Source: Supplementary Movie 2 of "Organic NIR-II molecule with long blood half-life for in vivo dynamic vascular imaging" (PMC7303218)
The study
The authors made a small organic dye, LZ-1105, that absorbs and emits in the second near-infrared window (beyond 1000 nm), and test it for imaging blood vessels through the intact skin of living, anaesthetised mice.

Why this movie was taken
It is one of a series in which the femoral artery and vein of one hindlimb were closed with a hemostatic clip for different durations; here 4 h. LZ-1105 (5 mg/kg) was injected intravenously into the shaved ICR mouse, and the clip was then removed. Single view of the hindlimb. Brightness is LZ-1105 fluorescence (1064 nm excitation, 1400 nm long-pass filter), which marks where dye-carrying blood is; there is no other marker. Exposure 300 ms, 1.52 frames per second. The printed clock runs from about 2.6 to 379 s; whether its zero is clip removal is not stated. The label ×20 is probably playback speed. No scale bar.

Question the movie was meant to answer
After the clip is removed following 4 h of closure, does dye signal change in the limb vessels, and if so where, when and how fast?

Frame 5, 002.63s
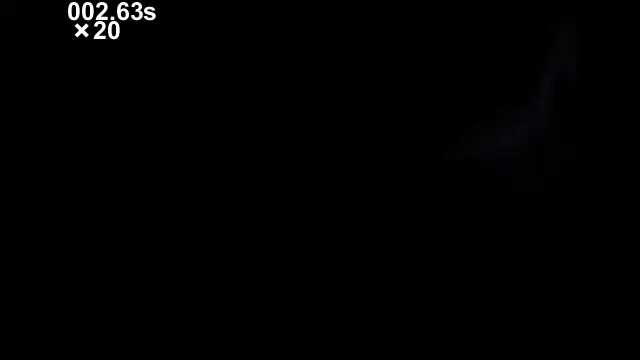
The mouse hindlimb normally receives blood through the femoral artery, which branches into smaller arteries and the capillaries of muscle and skin, and drains through the femoral vein running beside it. Clipping both vessels stops the main inflow and outflow together, leaving only whatever small collaterals bypass the clip. In other ischaemia work, hours without flow use up ATP, swell the endothelium, and let leukocytes and clots plug small vessels, so reopening the main artery need not refill the whole bed ("no-reflow"). Damaged endothelium may also leak. This experiment asks how far and how fast flow returns after 4 h.

LZ-1105 entered the circulation while the clip was on, so it labels blood arriving from the body; blood already trapped in the limb should carry little dye. A dark vessel may therefore be full but stagnant.

A trace of labelled blood is already in the most proximal vessel when the clock starts at 0 s: LZ-1105 gives a barely detectable curved line, probably the femoral trunk in the groin or upper thigh. The limb then shifts, which smears the line into a faint tapering band at 2.63 s, and no vessel can be traced beyond it. The movement could be handling of the limb as the clip comes off, but this is a guess. Artery and vein cannot be told apart here, and the rest of the limb is essentially unperfused by labelled blood.

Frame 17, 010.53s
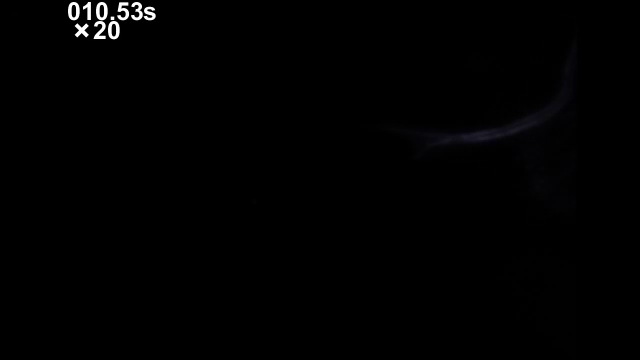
Labelled blood is now entering the limb from the body side, so the main femoral route is probably open again. LZ-1105 sharpens the earlier faint band into a continuous vessel by about 4 s. It then brightens and extends distally, reaching a fork by 9–10.5 s with two faint daughter vessels. Filling from trunk into branches fits arterial inflow.

The front gains only about a seventh of the field in 8 s, though the limb shifts between 5.3 and 6.6 s, making this approximate. Healthy femoral arterial blood travels at centimetres per second, so this inflow looks very slow. Probably dyed blood is pushing against a stagnant column and high downstream resistance, from spasm or plugged microvessels.

From about 8 s the trunk shows parallel streaks: artery beside vein, or dyed and undyed streams within one vessel. Weak, patchy signal in the adjoining proximal tissue may be early small-vessel filling or scattered light. Beyond the fork, the limb remains without detectable labelled inflow.

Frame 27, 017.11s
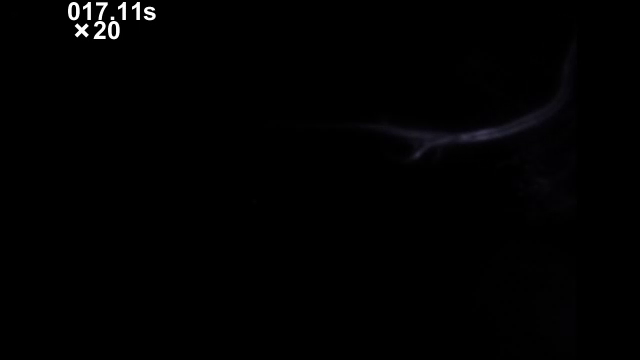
Labelled blood is now moving past the fork, mainly along the branch that continues in line with the trunk. This daughter has brightened, and LZ-1105 now traces it as a very thin, fading thread for roughly another sixth of the field. The advance is about as slow as before, although rising dye concentration may also be revealing a segment that was already faintly filled. The thread probably reflects a narrow, perhaps constricted lumen, or a thin dyed stream in stagnant blood.

The other daughter brightens strongly but hardly lengthens, and a faint twig appears beside it. In the mouse, the femoral artery divides into the superficial saphenous and the deeper popliteal artery, so this branch may simply dive into muscle; a blockage would look similar.

The trunk brightens modestly near the fork and keeps its parallel streaks, so artery and vein remain unresolved. The weak proximal tissue signal has not clearly spread, and no distal capillary bed or venous return is evident: conduits are refilling without detectable tissue reperfusion.

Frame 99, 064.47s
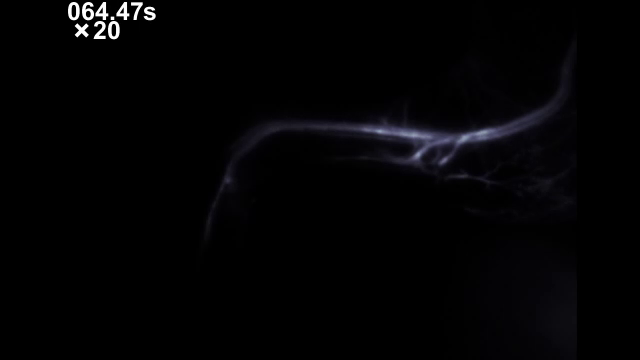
Labelled blood is pushing slowly through the in-line, probably saphenous, branch into the distal limb. LZ-1105 follows it around a bend by about 33–41 s, then down a thin segment, probably toward the foot, that is still lengthening at 64 s. The front covers roughly a third of the field in 47 s, slower than before, as expected if downstream resistance stays high. The earlier thread is now a broader, brighter vessel, so dye is replacing stagnant blood or the lumen is widening; brightness alone can exaggerate width.

The second daughter was not blocked: it sends out a thin distal vessel, while side branches and loops brighten near the fork. A branching network in proximal tissue resolves from about 33 s, so the earlier haze was at least partly small-vessel filling. This network becomes visible away from the fork first, then toward it, which suggests collateral inflow or veins draining toward the trunk; direction of flow is unresolved. Most distal tissue still lacks detectable dye, so reperfusion remains confined mainly to conduits.

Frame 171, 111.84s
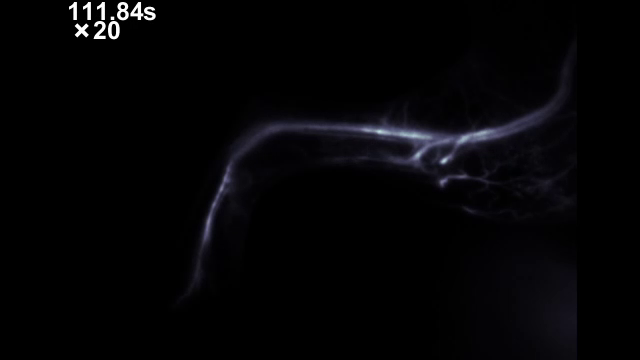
Labelled blood now reaches far into the foot, but still mainly through one conduit: the bend it rounded earlier is probably the ankle. The saphenous-like branch gains roughly a tenth of the field, more than half of it by about 88 s. Its faint tip then creeps forward and begins to splay while the segment behind it keeps brightening. Because the trunk's LZ-1105 signal changes much less, this distal rise probably reflects dyed blood gradually washing out or mixing with the stagnant column, rather than more dye in the circulation. The slowing tip suggests high outflow resistance, though smaller or deeper branches could also escape detection.

The second daughter's thin vessel extends farther along the lower leg. Near the fork, a short branch from the trunk and the proximal network develop bright ends facing each other. They may be one vessel dipping deep between them, or dye pooling at two poorly flowing ends.

Faint haze now fills some distal tissue beside the conduit: early small-vessel filling, leakage or scattered light. No distal capillary network or clear venous return is resolved.

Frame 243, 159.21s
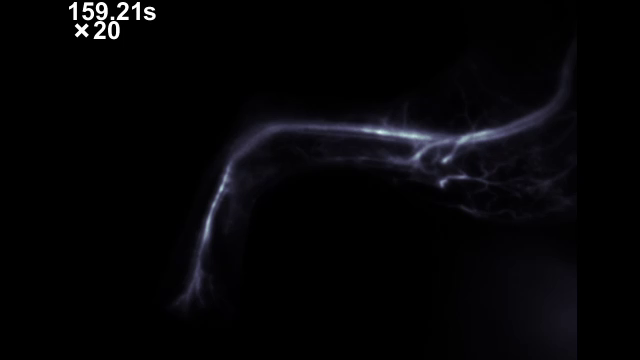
Labelled blood is now passing from the single foot conduit into its terminal branches. The faint splayed tip becomes a small fan by about 127–135 s, and its branches then brighten while the outermost edge barely advances. Such a fan fits arteries dividing toward the digits.

The foot conduit keeps gaining LZ-1105 signal while the trunk stays nearly steady, consistent with continued washout of undyed blood. Just past the ankle it looks beaded, with short side stubs: perhaps focal constriction, branch origins or changes in depth.

Fine curved vessels emerge faintly in the lower leg between the two main branches, and the haze around the foot conduit strengthens slightly. Some of that haze is therefore probably small-vessel filling, though leakage remains possible.

Most of the proximal network changes little, but the bright tip of the trunk's short branch starts to fade after about 147 s and has lost nearly a third of its signal by 159 s. Dye that collected there is therefore not permanently trapped: undyed blood is probably beginning to push through or dilute it. Reperfusion now includes small branches, but neither a dense capillary blush nor identifiable venous return appears.

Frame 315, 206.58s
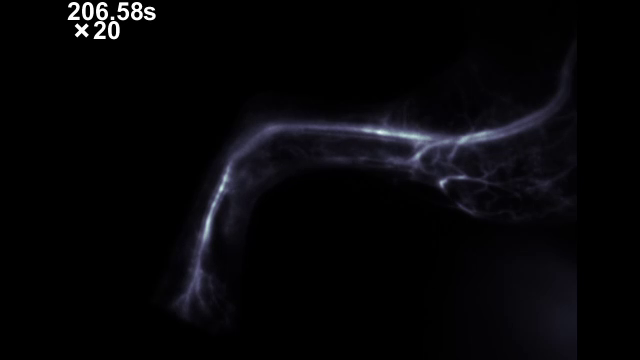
The foot's small vessels are now filling more widely, so reperfusion is spreading sideways from the conduit more than advancing along it. LZ-1105 turns the sparse terminal fan into a denser spray of fine branches, with faint ones reaching across the foot, most clearly by the end of the interval. The core of the upstream conduit brightens by only about a sixth and stays beaded at the same sites, which favours fixed branch origins, depth changes or stable narrowing over a moving dye front.

Haze gains patchy texture around the ankle and lower leg, consistent with capillary and venule filling, though leakage could add to it.

Near the fork, the short branch goes on losing its bright tip, which has largely cleared by about 175 s, while the arterial-looking streaks of the trunk change only slightly. Inflow of undyed blood from the tissue side would do this, and would be an early sign of drainage, but spasm or displacement of pooled dye could too. The bright end opposite it stays lit and becomes continuous with a neighbouring curved vessel by about 199–207 s, so the two facing ends are probably not one vessel dipping deep. Flow direction is unresolved, and no clear venous return is identifiable.

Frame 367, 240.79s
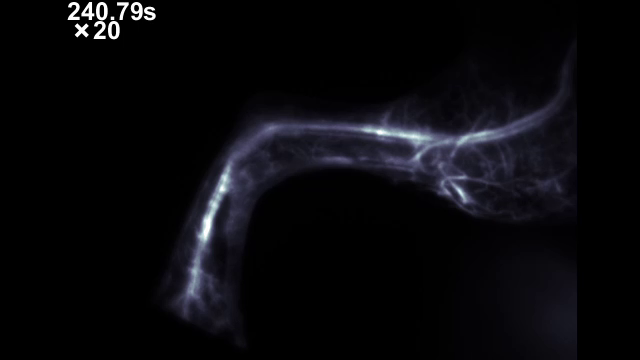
The microvascular bed now opens across the whole limb at once. Signal in the foot, shank and thigh tissue, almost flat before about 205 s, climbs together and fastest at about 219–222 s; the limb's total LZ-1105 signal rises by about half in 34 s, some six times faster than earlier. Such synchrony is not a front creeping along one conduit. A fall in downstream resistance is likely, through dilation, relaxing spasm or clearing of plugs; more dye-rich inflow is less likely, because the trunk rises only by about a quarter and slightly later.

In the foot, blush fills in between the terminal branches, and the strip opposite the conduit brightens to the foot's visible edge, a straight line beyond which the digits are probably covered. A band between strip and conduit lags. Capillary and venule filling probably dominates, but leakage through injured endothelium would also blur the branches. The conduit widens as new signal appears on both flanks of its bright core, which fits companion veins filling beside the artery.

Near the fork, a straight vessel emerges beside the earlier curved one from about 217 s and is very bright by 241 s. It fills after the tissue began to, as a collecting vein should, though a collateral is not excluded.

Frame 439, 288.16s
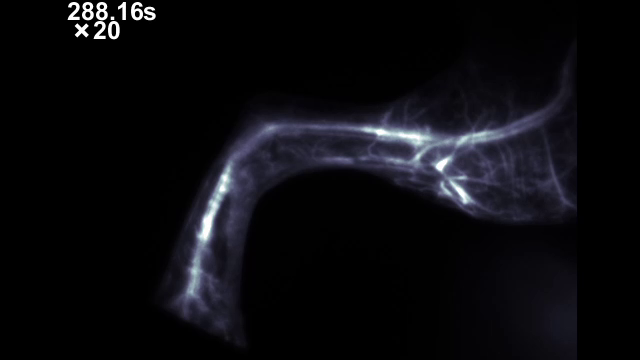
Labelled blood now probably drains back toward the trunk. The straight vessel beside the knee brightened first; from about 241 s dye appears at the far tip of the short branch, joined to that vessel by a thin waist, and then spreads up the branch toward the trunk, becoming very bright by about 265–272 s. This order, tissue, then straight vessel, then branch, fits a venous tributary. This is a different vessel from the curved one whose bright end earlier faced the branch. Its brightness above the trunk's probably reflects a shallow or wide lumen as much as dye content.

The trunk supports this reading: signal along the edge where the branch enters grows by about a third, while its brightest streak gains little. Blood from a tributary often stays along one wall of a vein, so this is probably dyed venous return, although direction inside the trunk is not seen. Beyond the fork, a second lane also begins to fill beside the saphenous-like vessel. A long straight vessel across the proximal thigh emerges from about 240 s and is a full line by about 260 s; late filling favours a superficial vein.

The blush goes on rising, more slowly: by about a third in the shank and the foot strip, and more in the distal foot. Late capillary filling explains this, but slow leakage cannot be excluded.

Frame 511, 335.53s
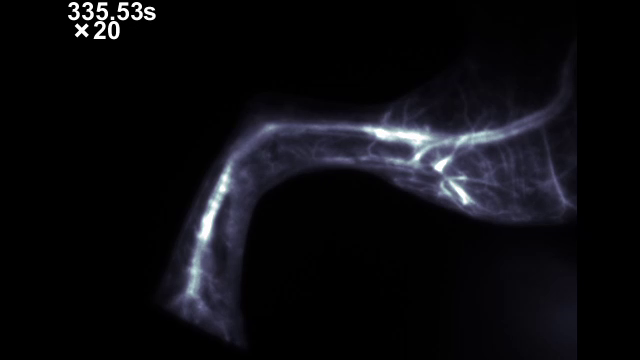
Reperfusion is slowing rather than finished: labelled blood keeps the branching pattern it had at 288 s, and the limb's total LZ-1105 signal rises by about a tenth, roughly a quarter of the earlier rate. The clearest gain is beside the saphenous-like vessel just beyond the fork. A lane along one side of its bright core fills by about a third, far more than the core, whose brightness is near the display ceiling. A companion saphenous vein filling with returning blood is the likeliest cause; dilation alone would not favour one side.

The trunk shows the same pattern: its edge on the side of the short branch brightens by about a fifth while the brightest streak gains only a few per cent, as expected if dyed venous blood keeps joining there. The short branch and the straight vessel below it stay very bright, and the thin waist between them persists unchanged. Their lasting brightness shows retained or continuously supplied dye, not a passing bolus.

The foot blush still increases, by about a tenth in the strip, a quarter in the band beside the conduit and nearly a third at the distal edge. The late-filling regions are therefore catching up, probably as poorly perfused small vessels fill. Slow leakage would look similar, but the rate is falling, so nothing suggests that leakage is accelerating.

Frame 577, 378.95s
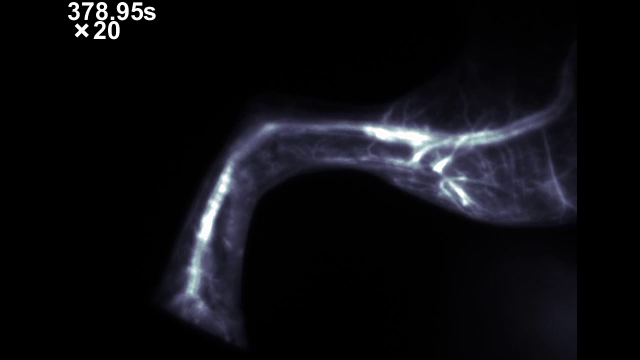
Reperfusion continues slowly along established routes. Labelled blood still accumulates beside the trunk: LZ-1105 along its edge rises by about a third in 43 s, while the brightest streak gains about 5%, so the trunk now looks wider on the side where the short branch enters. This probably reflects growing return of dyed blood through the femoral vein. The lane beside the saphenous-like vessel fills a little more, which fits the same drainage farther upstream. The straight vessel near the knee dims slightly while its curved neighbour brightens, so dye is redistributing between connected vessels, which argues against completely static pooling.

In the foot, a short streak in the strip opposite the conduit now stands out, after brightening steadily through the preceding minute: another small vessel is filling slowly. The blush still gains about 5% in the strip and 13–18% in the distal foot and the band beside the conduit, which remains dimmer than the strip. Neither accelerating leakage nor complete tissue refilling is evident.

Over the movie, labelled blood returned through conduits within about two minutes, whereas most small vessels filled in one step at about 205–245 s, followed by probable venous return. That lag fits high microvascular resistance that later fell, but does not prove no-reflow.

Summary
The femoral artery feeds the hindlimb through branching arteries and capillaries, and the neighbouring vein drains it. After 4 h of closure, blood returning from the body carries LZ-1105, whereas blood trapped in the limb should carry little. Labelled blood is barely detectable at 0–2.6 s, traces the femoral trunk by about 4 s and reaches its fork by 9–10.5 s. It then follows one main, probably saphenous, branch around the presumed ankle (29–41 s) and far into the foot (about 112 s), and terminal branches form a small fan by 127–135 s. Tissue signal then stays low until about 205 s, when foot, shank and thigh brighten together, fastest at about 220 s. Vessels near the knee follow: a straight vessel (from 217 s), then the short branch leading to the trunk (from 241 s), then one edge of the trunk itself (to the end). This order suggests that dyed blood crossed the microvessels and drained through veins. After 288 s the gain slows but does not stop. Conduits thus refilled minutes before small vessels, probably because microvascular resistance was high and then fell.

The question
Yes, the dye signal changes strongly: from trunk to foot along conduits (2.63, 64.47 and 159.21 s), then in tissue throughout the limb (206.58 to 240.79 s), then in probable veins (240.79 to 378.95 s). The visible front slows from about a seventh of the field in 8 s to a third in 47 s, then to a tenth in the next 47 s. If the shank is roughly 2 cm long, a guess, these are about 1, 0.5 and 0.15 mm/s; another study of clip release in mice reported 0.026 to 0.51 mm/s (PMC8581431). The limb's total signal rises about six times faster at 215–245 s than at 120–190 s. The clip-removal time and scale are unknown, rising dye can mimic an advancing front, and the brightest vessels reach the display ceiling late.

The companion movies support an effect of closure time. After 1 h, dye is in the foot by about 20–25 s and tissue signal rises fastest at about 60 s. After 8 h it stalls near the ankle and spreads along the foot only after about 16–20 min. After 12 h it never gets beyond the proximal vessels in 26 min. Each is one animal, with no unclipped limb.

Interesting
1. The short branch near the knee fills to a bright tip by 64–88 s, loses that tip between about 147 and 180 s, and fills again from the knee side at 241–272 s. Dye may first have entered from the trunk, then been cleared by undyed blood draining from the tissue, then been replaced by dyed venous blood; spasm could also explain the fading. Confidence is moderate. Tracking labelled red cells or laser speckle imaging would give direction.

2. Tissue across the whole limb brightens in one step at about 220 s, rather than in order of distance from the trunk, with no comparable jump outside the limb. A shared fall in resistance, from dilation or release of spasm, fits best; a rise in arterial pressure is possible. The step is clear, its cause uncertain. Simultaneous blood pressure and laser Doppler recording would separate these.

3. A band beside the foot conduit fills late, still gaining signal when the movie ends, and stays dimmer than the strip beyond it. It may be bone or tendon, or muscle with delayed reflow; light scattered from the conduit adds to it. I favour anatomy, weakly. Compare an unclipped foot, then perfuse lectin and section the tissue.

